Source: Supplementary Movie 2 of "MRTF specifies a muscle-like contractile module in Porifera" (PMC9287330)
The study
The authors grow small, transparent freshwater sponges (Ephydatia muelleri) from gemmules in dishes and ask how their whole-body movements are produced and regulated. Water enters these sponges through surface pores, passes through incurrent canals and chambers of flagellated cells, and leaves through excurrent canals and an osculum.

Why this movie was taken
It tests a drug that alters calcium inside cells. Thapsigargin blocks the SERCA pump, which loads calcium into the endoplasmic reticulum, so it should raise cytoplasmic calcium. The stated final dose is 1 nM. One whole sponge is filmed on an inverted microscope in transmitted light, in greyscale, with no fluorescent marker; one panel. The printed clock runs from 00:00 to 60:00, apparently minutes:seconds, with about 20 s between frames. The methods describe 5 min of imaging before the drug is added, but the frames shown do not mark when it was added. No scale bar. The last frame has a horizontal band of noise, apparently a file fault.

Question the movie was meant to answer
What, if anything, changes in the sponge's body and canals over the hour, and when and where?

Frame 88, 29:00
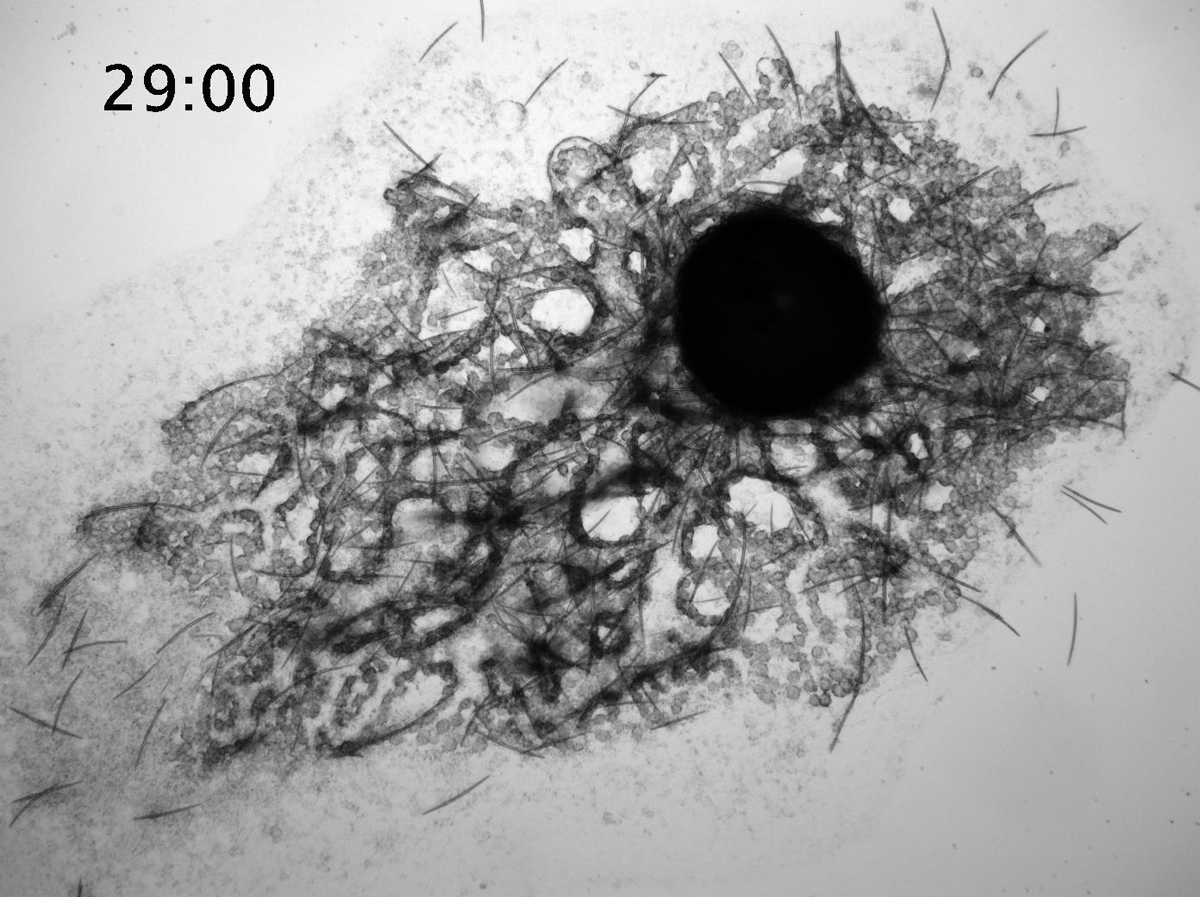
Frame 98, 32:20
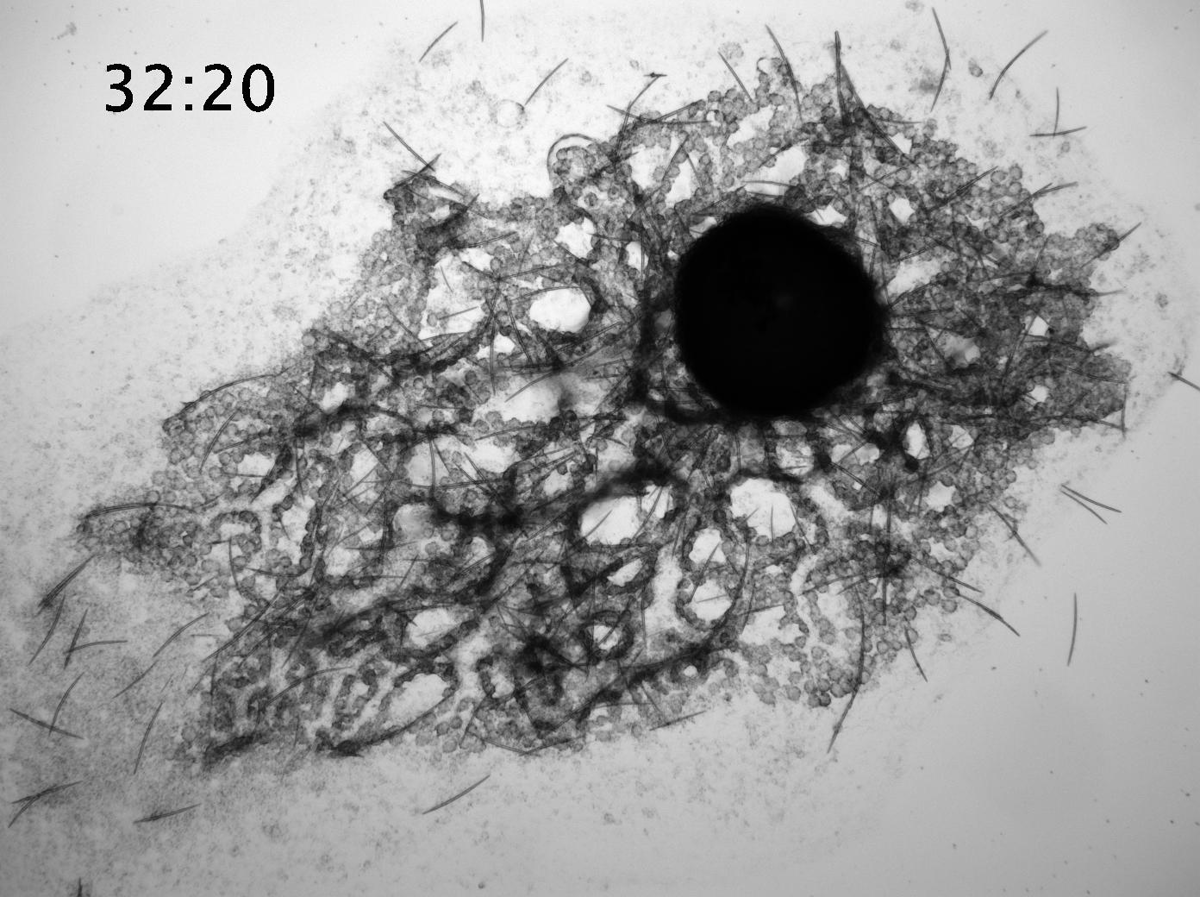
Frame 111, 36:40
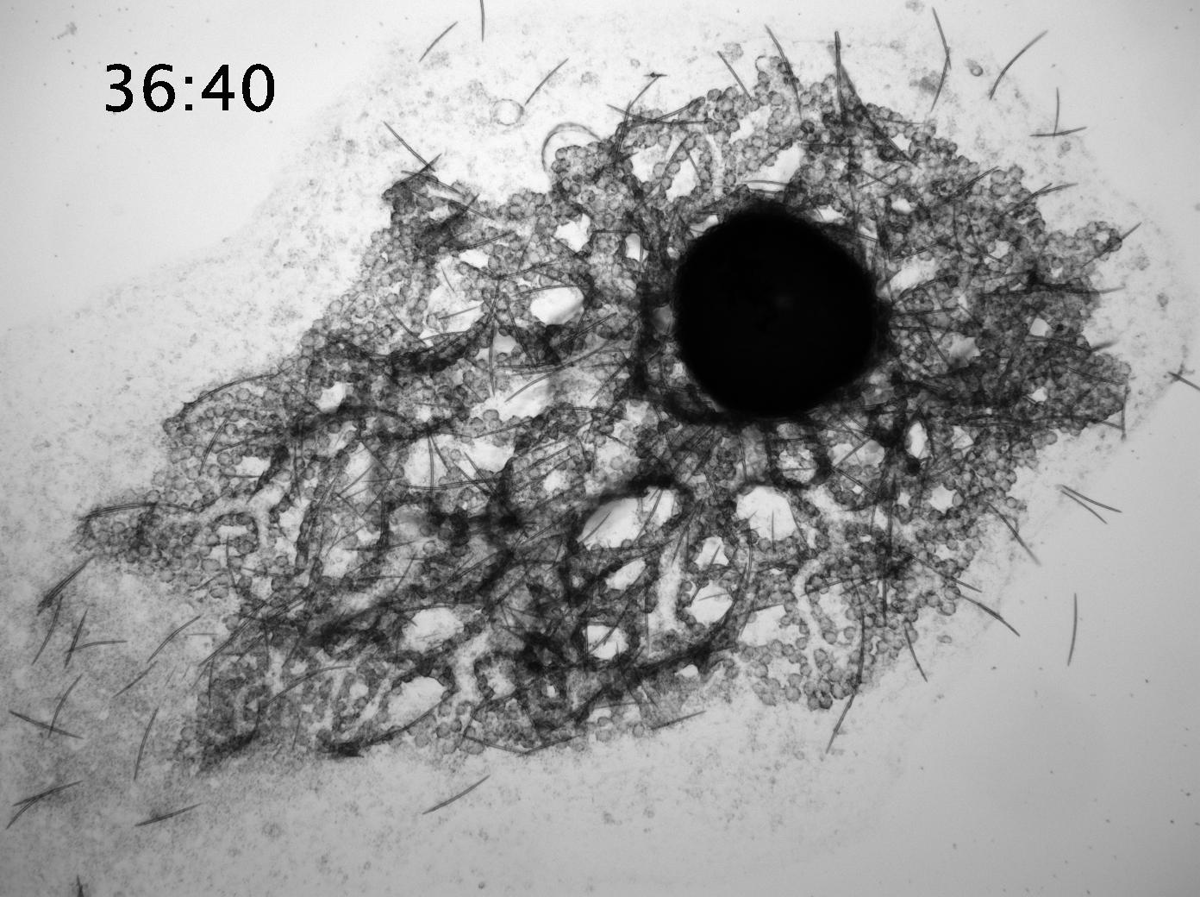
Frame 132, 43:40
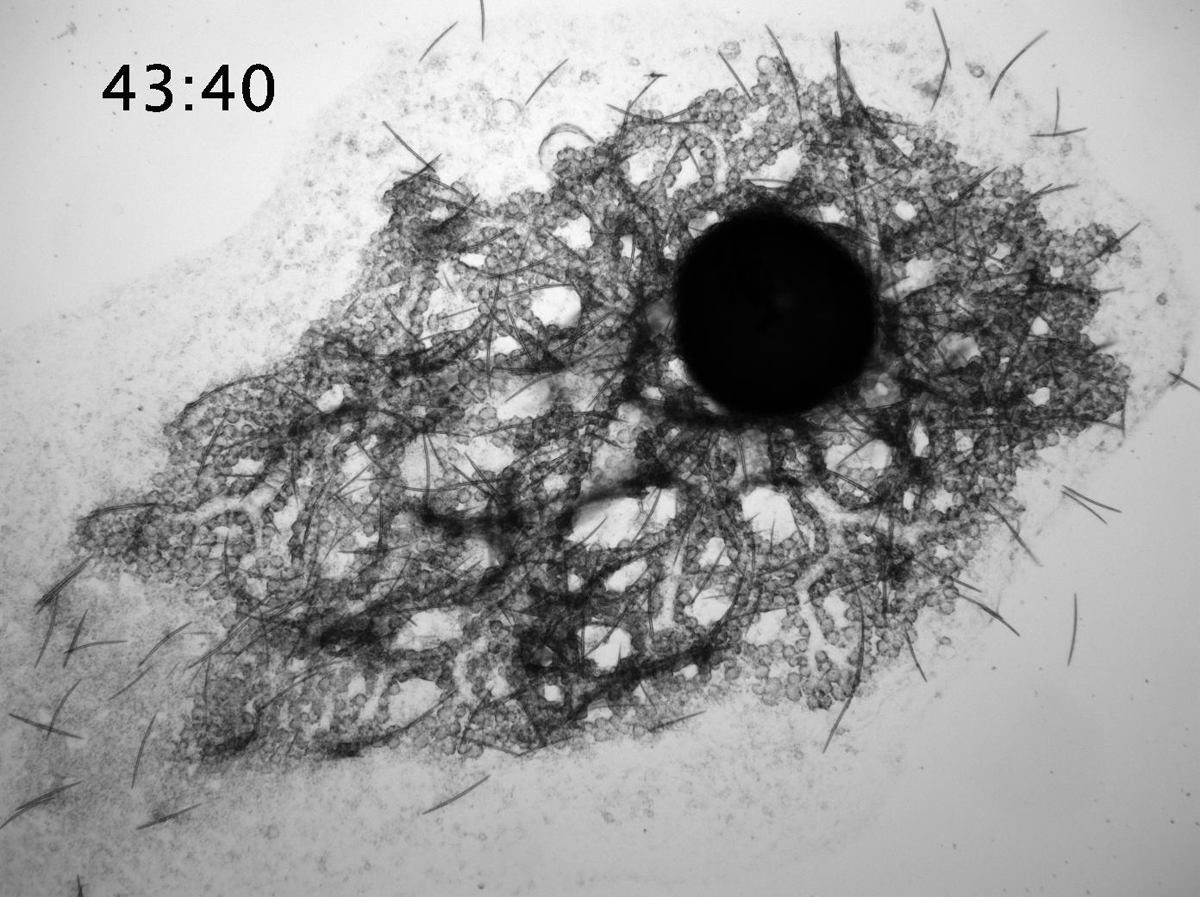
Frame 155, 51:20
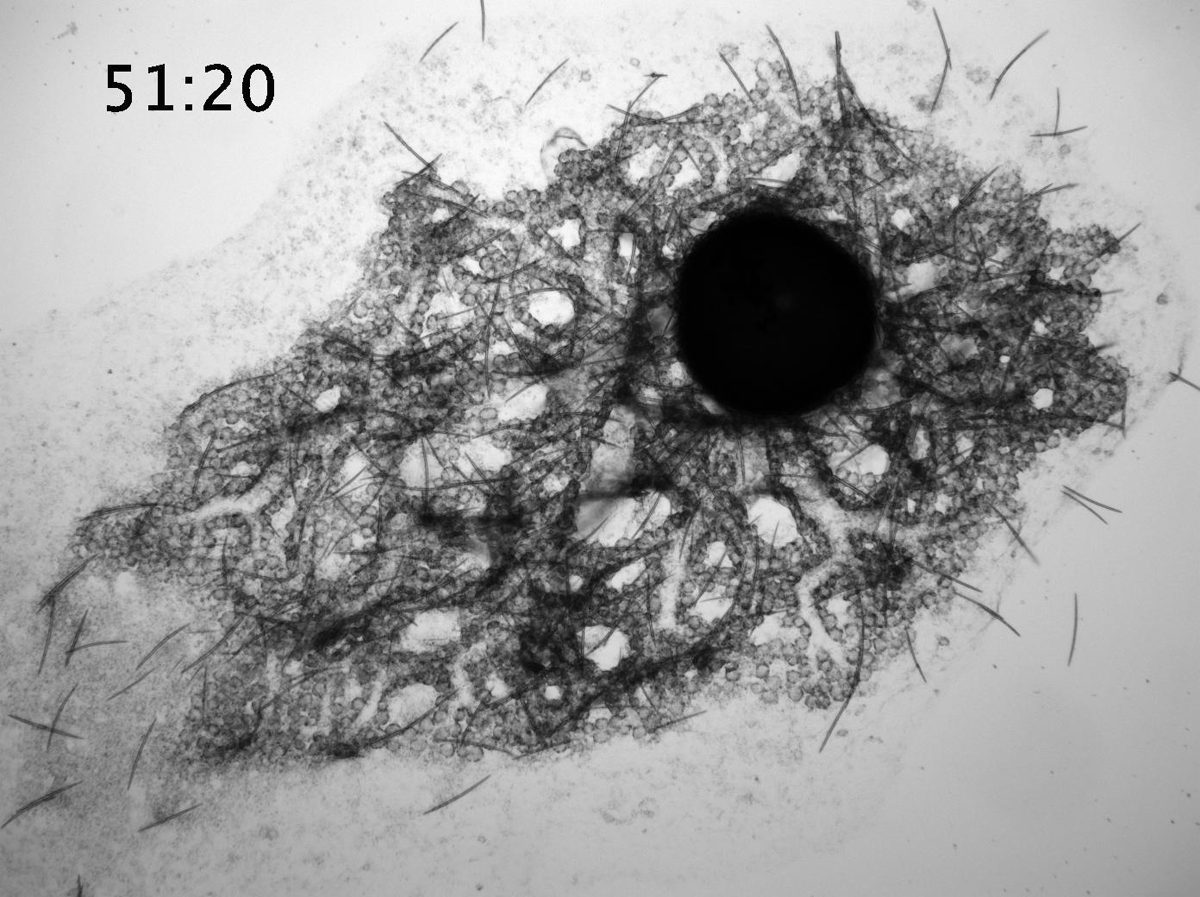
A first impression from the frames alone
Two separated thin-walled compartments twitch together while the chambers beneath stay still. Seen: near 37:40 to 40:00 both outlines pull in and spread again within about 2 min. From 40:20 the outline by the channel pulls in a second time, harder, and the balloon follows only weakly. The underlying chambers hardly move. Inference: this looks like a second, faster type of movement than the roughly 20 min contraction. It could be a shared pressure drop, such as an outlet opening, or a conducted signal that reaches only surface or outlet pinacocytes. The unequal second cycle does not sit easily with one perfectly shared pressure. An effect of thapsigargin on local calcium release is possible but untested.

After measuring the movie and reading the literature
Separate thin-walled sponge sacs shrink together
In two small freshwater sponges, thin-walled sacs on opposite sides of the body abruptly shrank together in three of four clear events, once before the calcium drug was given, but quick joint refilling was seen only once and the cause is untested.

The event is real, but its cause is untested: nothing here measures pressure, flow, an outlet opening or calcium.

At the end of recovery from contraction, two faint domes lie on opposite sides of the gemmule husk. Between 37:20 and 38:40 both walls sweep inward, and by about 40:00 they have recovered 56% (left) and 63% (right) of that movement. Frame differences show the curved walls. A small top arc pulls in with them but recovers only 37%. The three speeds correlate at 0.93-0.96 without a whole-frame lag, though the left may turn slightly earlier. Large walls move about 30 px, tissue patches under 1 px. Spicules, brightness and focus are steady. The second pull-in, from 40:00, is almost confined to the left: 26,458 changed pixels against 806 on the right and 38 at the top.

Across all movies I found four abrupt pull-ins of visible paired walls, in two sponges. Three of four are joint; one of four is followed by quick joint refilling. In the L-NAME sponge, both sides pull in during ink treatment, before thapsigargin (M3 f34-37), and again after it (M4 f86-91). Thapsigargin is thus not required for a joint pull-in, on the strength of one event. The mechanical and ML-7 movies show no resolvable sac and cannot serve as negatives.

In the main movie the sacs shrink as contraction begins, nearly vanish, and refill over 24:00-37:00 just before the pulse. In M4, slow filling again precedes fast collapse, and one sac is a finger projecting beyond the tissue. I infer outlet sacs sharing a pressure that is released (50%). Against this stand the one-sided second cycle, a fold that jumps almost alone in M4 at f78-79, and an east side slightly ahead in M3 without prompt refilling. Coupling must be partial. Active contraction by a fast signal remains possible (30%), since frames are 20 s apart. The sacs may be incurrent tent (15%).

Fig. 3 of the source shows smooth canal-diameter curves and no such pulse; the passages read do not mention it. Nearest known is osculum contraction within the sneeze of this species (PMC3890488). What remains as new is the abrupt, mostly joint shrinking of separate sacs with little movement of the chambers. A new case of a known kind. Decisive test: 1 s side-view imaging with beads at each outlet, in untreated and treated sponges.

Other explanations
1. Near-synchronous active contraction of outlet or surface pinacocytes by a conducted or paracrine signal: 30%. For: unequal second cycle, small leads of one side in M2 and M3, one-sided jump in M4. Against: zero whole-frame lag over about 500 px in M2 and partial refilling within about 80 s. 20 s frames cannot exclude a fast signal.
2. The domes belong to the apical tent/atrium (incurrent): 15%. For: they shrink in phase I and refill in phase II as the paper describes for the atrium. Against: separate curved outlines and the finger beyond the tissue edge in M4. An osculum also contracts during the sneeze (PMC3890488), so timing does not decide.
3. Thapsigargin as a necessary cause: under 5%, given the M3 event; but that is one event in one L-NAME-treated sponge, and the drug could still cause the quick refill or second cycle.
4. Drift, focus, light or splice artefact: under 1%.

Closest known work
Nearest opened: PMC3890488 (passages): in E. muelleri the sneeze involves osculum contraction, inflation, then canal contraction and recovery, with the osculum a flow/pressure sensor. Same: outlet movement linked to the sneeze. Left as new: abrupt joint pull-in of separate sacs over about 1-2 min with little canal or chamber movement.
PMC11883242 (opened, passages): E. muelleri canal expansion is a wave after shaking and simultaneous after chemical stimulation. Same: simultaneous movement is known with bath-applied chemicals. Differs: whole canal cycle.
PMC13461416 (opened, passages): osculum closure and local contraction in marine demosponges as separable behaviours. Differs: species and oxygen readout.
PMC5157188 (search abstract only): osculum area follows excurrent speed in Cliona.
PMC9287330 (source, opened): biphasic cycle.
Elliott & Leys 2007 was cited but not available to read here and may describe related movements.

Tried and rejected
Drift, focus and brightness: rejected. Control patches with the same index: no reversal. In M3 and M4 the control index also rises over the chosen window, as any slow drift does by construction, so the wall images, not the index alone, carry those events. Whole-tissue twitch: under 1 px. Outlet beside the husk: step change, no opening resolved. M1 as a repeat: rejected. M5 as a negative control: unusable. Darkest-pixel tracking fails for right and top after f121.

